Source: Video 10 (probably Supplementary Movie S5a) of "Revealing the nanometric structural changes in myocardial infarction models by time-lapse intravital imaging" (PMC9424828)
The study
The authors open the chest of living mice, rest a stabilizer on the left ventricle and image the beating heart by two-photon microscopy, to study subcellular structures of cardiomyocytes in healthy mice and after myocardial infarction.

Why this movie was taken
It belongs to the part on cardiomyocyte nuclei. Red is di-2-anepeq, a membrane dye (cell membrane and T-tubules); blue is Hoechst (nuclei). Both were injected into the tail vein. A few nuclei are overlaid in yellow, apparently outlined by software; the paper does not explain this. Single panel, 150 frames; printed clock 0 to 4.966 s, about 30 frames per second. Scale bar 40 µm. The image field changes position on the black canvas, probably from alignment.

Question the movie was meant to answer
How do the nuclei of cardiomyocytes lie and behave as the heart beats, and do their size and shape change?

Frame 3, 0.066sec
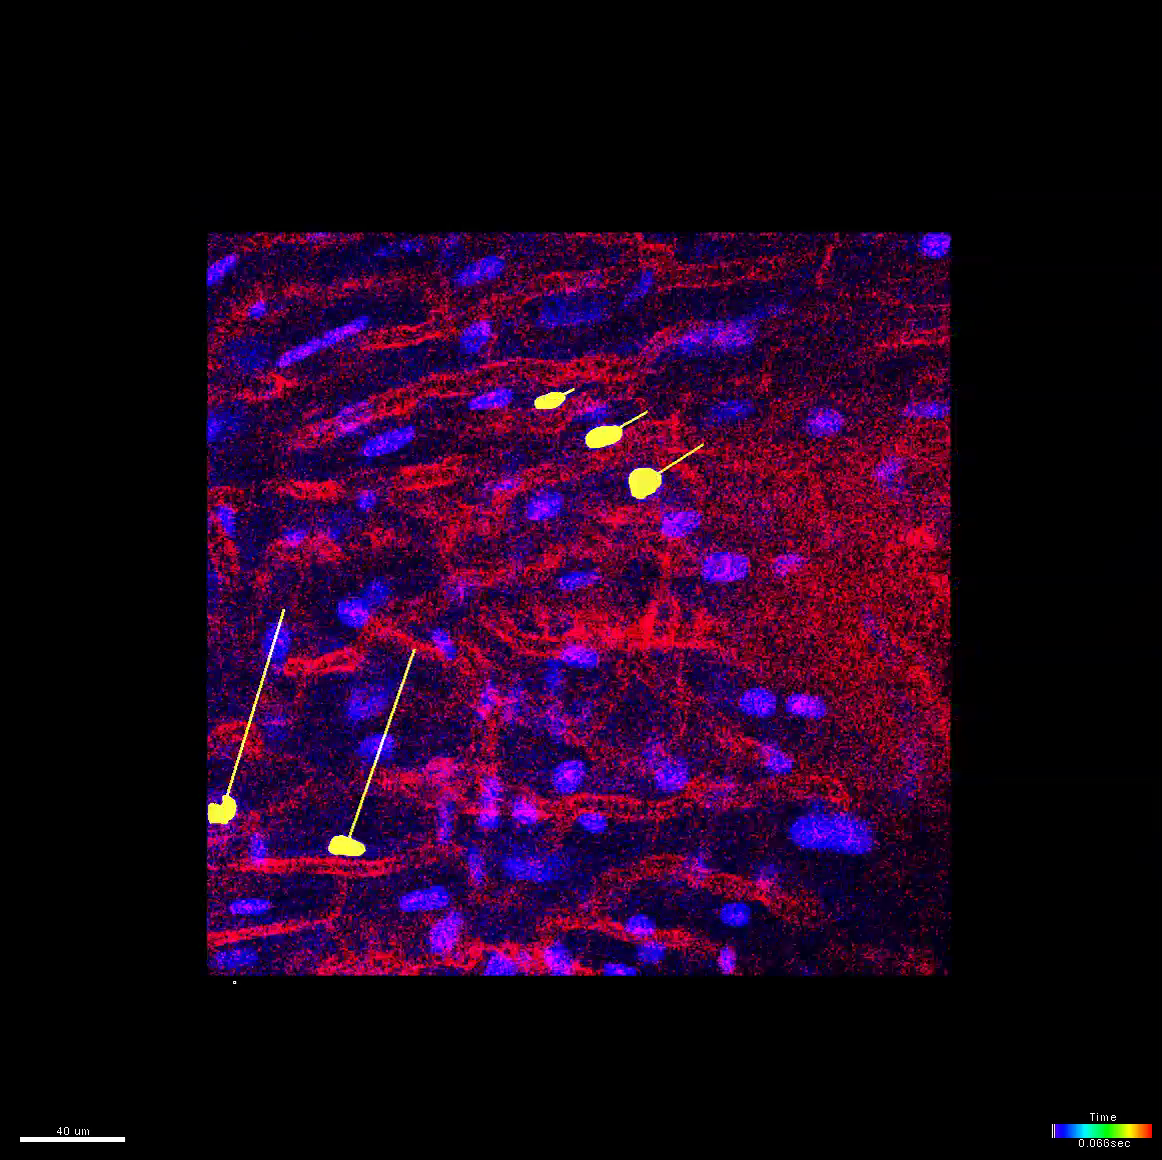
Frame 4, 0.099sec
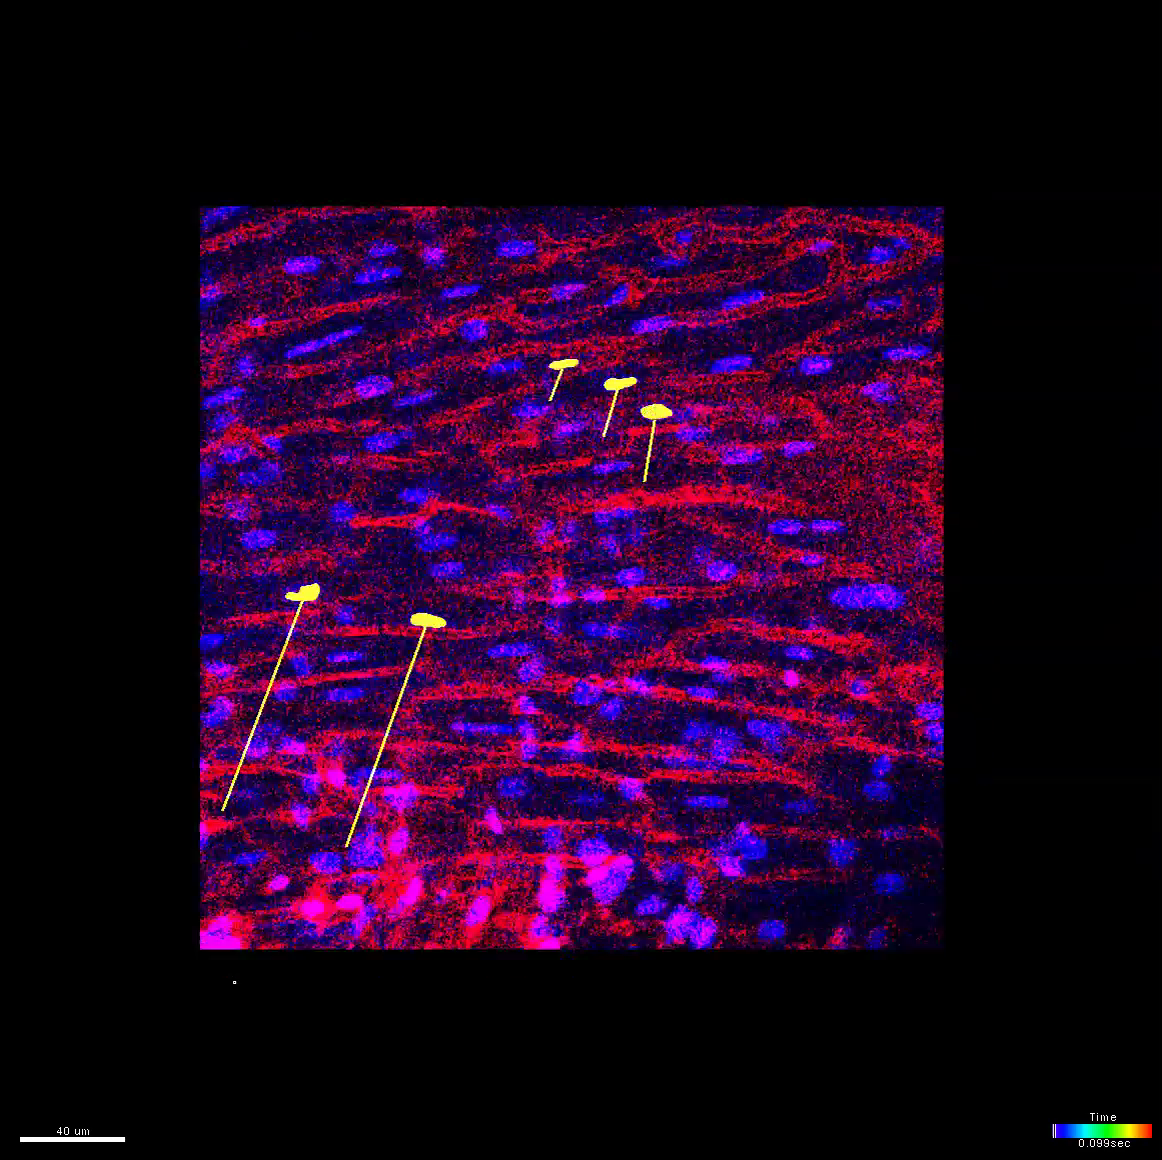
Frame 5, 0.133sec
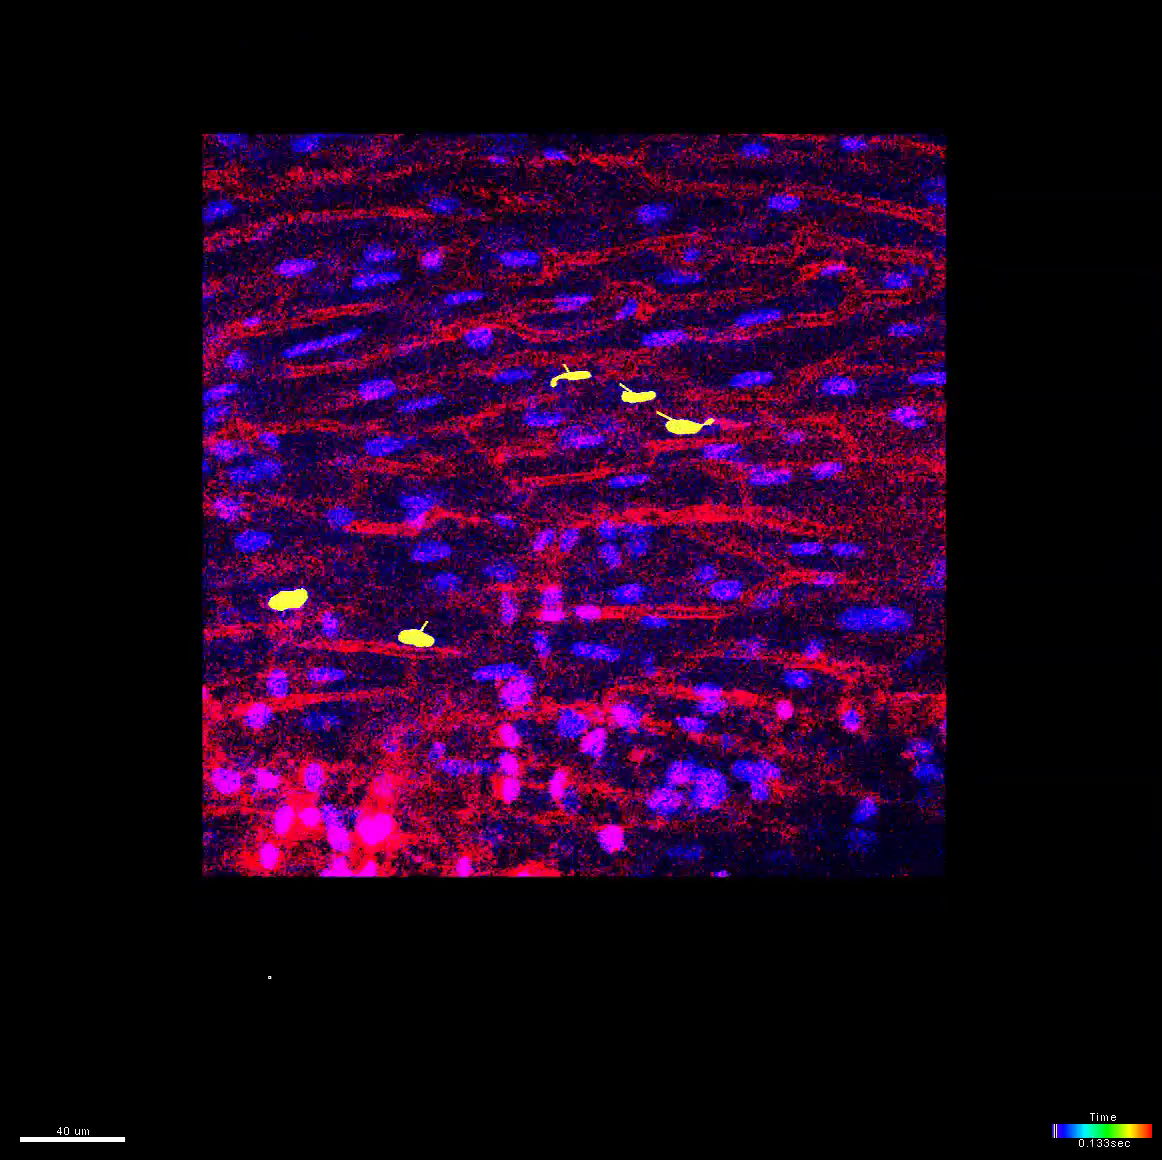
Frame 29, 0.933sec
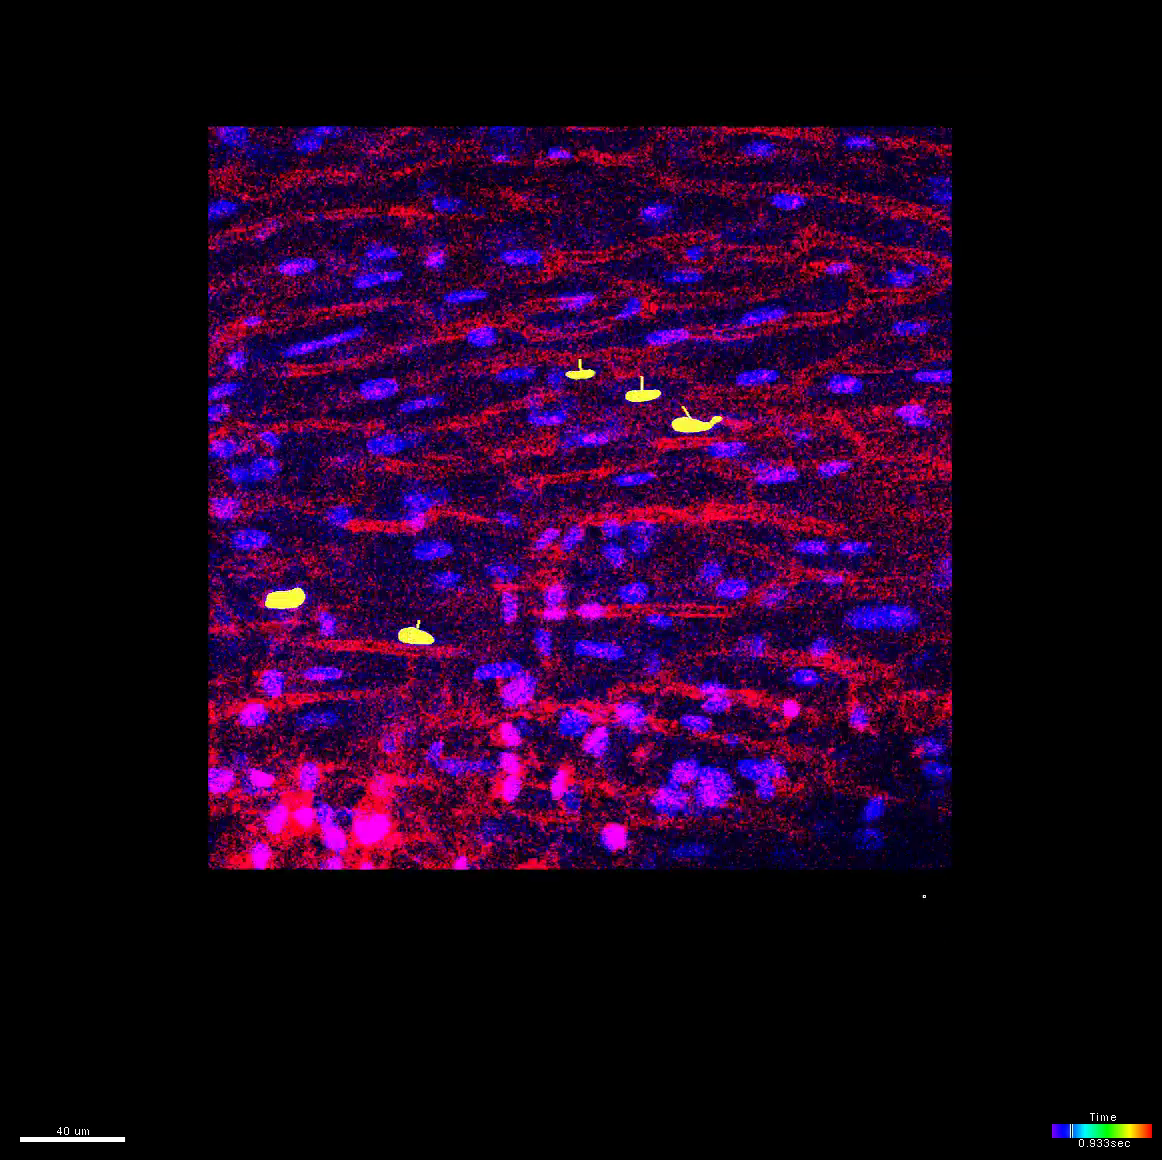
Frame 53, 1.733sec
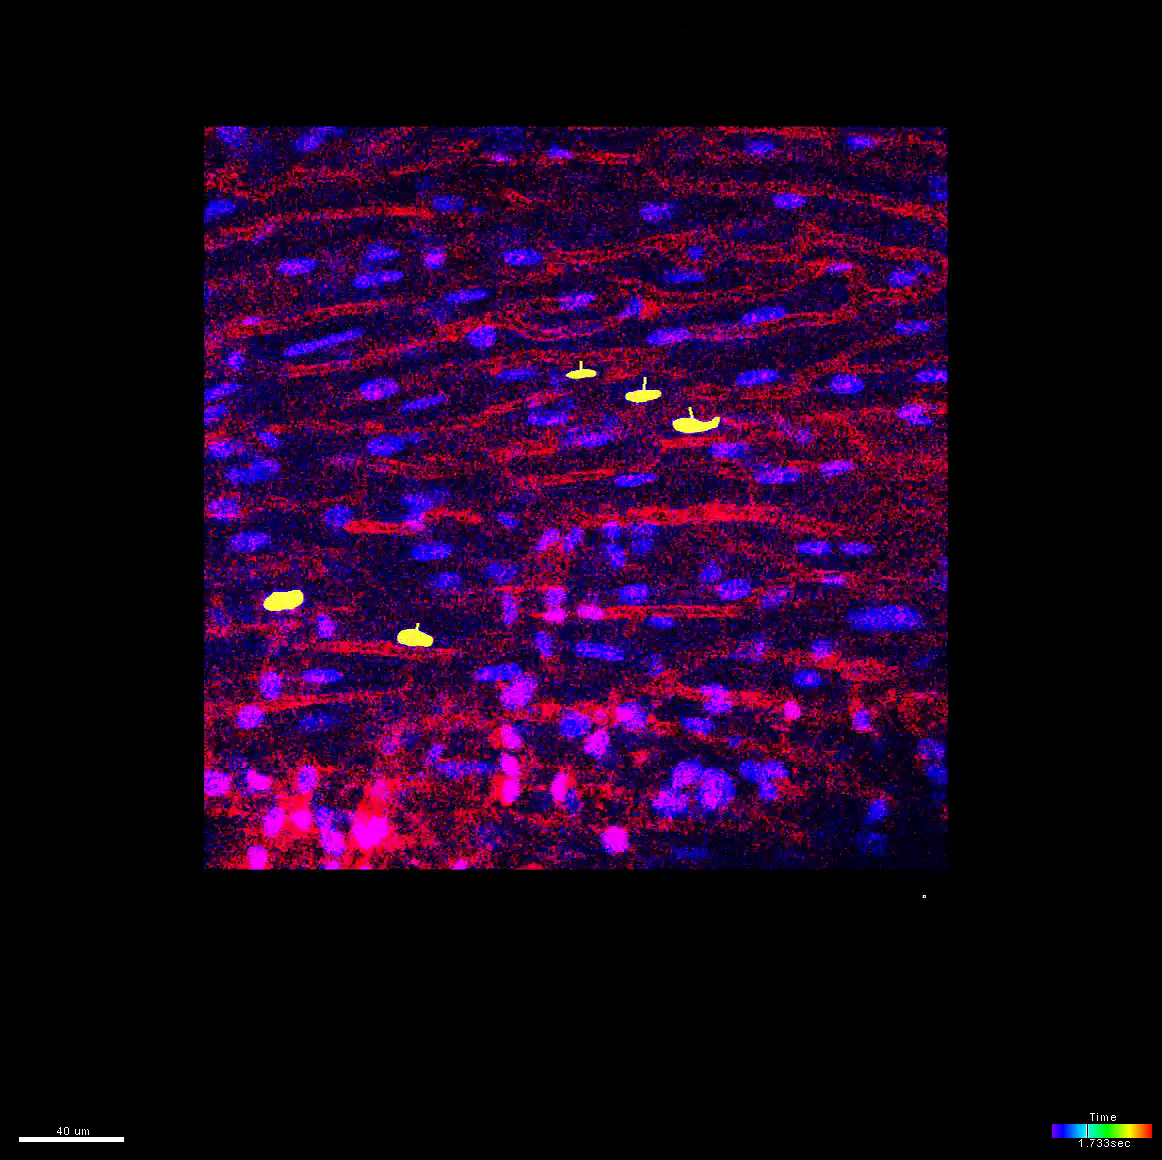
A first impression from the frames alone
The once-per-beat swelling of nuclei follows scan stretch, so a nuclear-area trace may mostly report wall velocity. Seen: trio nuclei are round in frames 3, 35 and 103 when their rows are stretched. In frames 132-137 the trio is flat while nuclei near the crowded edge are tall and tilted, so the 'swollen' cells change as the sweep moves through the scan. Notes measured almost no change in length along the fibres. Established: a nucleus moving during line scanning is stretched or compressed along the motion. Inference: most apparent pulsation in area is motion, and the direct squeezing signal is hidden.

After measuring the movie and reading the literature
Beating-heart nuclei seem to swell from scan distortion
In one movie of a living mouse heart, 30 matched nuclei looked about two thirds larger at one point of the beat, but the membranes around them were stretched by the same amount in the same rows, so most of that swelling probably comes from tissue moving while the microscope scans and not from the nuclei growing.

The decisive test, a scan with the slow axis turned, cannot be done on this file, and one continuity test came out against the reading. What follows holds for one recording.

Once per beat the outlined trio of nuclei turns from flat to round. I averaged the repeating frames by beat phase and matched only the membrane channel, so nuclei did not set the stretch estimate. In the rounded phase the tissue is stretched across the fibres 1.64 to 1.81 times over most rows, and displacement depends on scan row and little on horizontal position. Thirty unmarked nuclei gave a median area gain of 1.66 and width gain of 1.04; area divided by membrane stretch is 0.97, interval 0.82 to 1.09. In that phase, as a group, nuclei changed no more than their surroundings. This is seen.

That the stretch comes from scanning is inferred. Real thickening of the tissue would stretch membranes too, but would need about 65% across fibres with almost no change along them. The stretched band also moves to other rows in late frames. With rows scanned upward in the display, vertical motion joins successive frames with residual jumps of 54 and 39 pixels, against 132 and 133 for downward scanning. Horizontal motion agrees late (27 against 52) but disagrees early (87 against 70).

More speaks against a complete account. Two of five outlined nuclei grew only about 1.2 times in height, and a third over-rounded. In four of six phase groups 3 to 7% of area remained after correction, with intervals above one. Across 284 pairs the slopes are below one, 0.78 for area and 0.77 for height, and correction hardly narrowed the spread, 0.286 to 0.251. Five upper nuclei in a poorly averaged late group, and 24 lower ones in another, were larger than their stretch predicts. Focus change and rough outlines are visible. The tall lower-edge nuclei of frames 132-137 were seen, not measured.

A small true deformation is expected: isolated cardiomyocyte nuclei shorten 6.6% at 11.4% sarcomere compression. Area hides it here; length along the rows is less affected.

The paper reads the movies as elastic nuclear deformation and says 30 Hz scanning with the stabilizer avoids distortion. Video11, apparently these five nuclei, swings from about 144 to 217 square micrometres, similar to the size of the stretch. The mechanism is established for beating-heart microscopy (PMC4428079); only its application to this nuclear trace is new. The infarct comparison was not tested.

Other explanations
1. Real nuclear swelling as the main cause: about 4%. The membranes stretch equally in the 30-nucleus test. A residual area gain of 3-7% in four other phase groups leaves room for a small real change or a registration bias.
2. Real thickening of the whole tissue as the main cause: about 6%. It would need about 65% growth across fibres with -0.8% length change along fibres in that phase (-3.5 to +5.6% over all phases). The test on 30 nuclei cannot separate this from scan stretch, since both stretch membranes too; only size, row dependence and frame-to-frame continuity argue against it. Moderate thickening stays possible.
3. Focus change: contributes, about 3% as the main cause. The right of the field turns to different red tissue in the stretched phase.
4. Segmentation error: contributes, about 2% as the main cause. Outlines gain tails and notches; it may explain the odd outlined nuclei, which is untested.
5. Real contraction squeezing at a few per cent is expected: isolated adult cardiomyocyte nuclei shorten 6.6% at 11.4% sarcomere compression, with a width increase. It can coexist with the scan effect and was not resolved here.

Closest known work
Nearest: PMC4428079 (opened, passages), a review of in vivo cardiac microscopy. Same: laser scanning of a moving heart gives in-frame distortion whose severity follows instantaneous tissue speed, with constant-velocity corrections cited. Differs: no test of nuclear area. What is left as new is only the application: measuring that membrane stretch accounts for the apparent nuclear area gain in this recording.
PMC6207786 (opened, passages): rat beating heart; says images are distorted by movement during each frame's scan and uses non-rigid registration. No nuclear-size test in the passages read.
PMC6079295 (opened, passages): mouse heart at 30 frames/s, resonant; reports minimal distortion compared with slower scanning. Differs: distortion here is large.
PMC13289718 (opened, passages): general correction for scanning instruments, demonstrated on an ophthalmoscope.
PMC12611788 (opened, passages): true nuclear strain in isolated beating cardiomyocytes; a benchmark.

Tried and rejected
Per-frame red-only row matching ran out of time after frame 29 and was noisy; replaced by phase averages. A first pass on outlined nuclei mixed neighbours because search windows overlapped (area slope 0.58, height slope 0.57); redone with nearest assignment (area slope 0.79, r 0.74; height slope 0.88, r 0.87; width slope -0.13). The redo was prompted by that fault, but it also moved the result toward the reading. Stretch values at extreme rows (-1.93, -3.74, about 3.1) are extrapolation failures and were not used. The late group 132/137/144 aligned poorly (r 0.55 and 0.32). Reference-phase warp was fitted only as a single linear term in the continuity test. The source's 0.198 um/pixel (about 101 um for 512 pixels) disagrees with about 284 um from the scale bar here; unresolved, perhaps a different zoom.

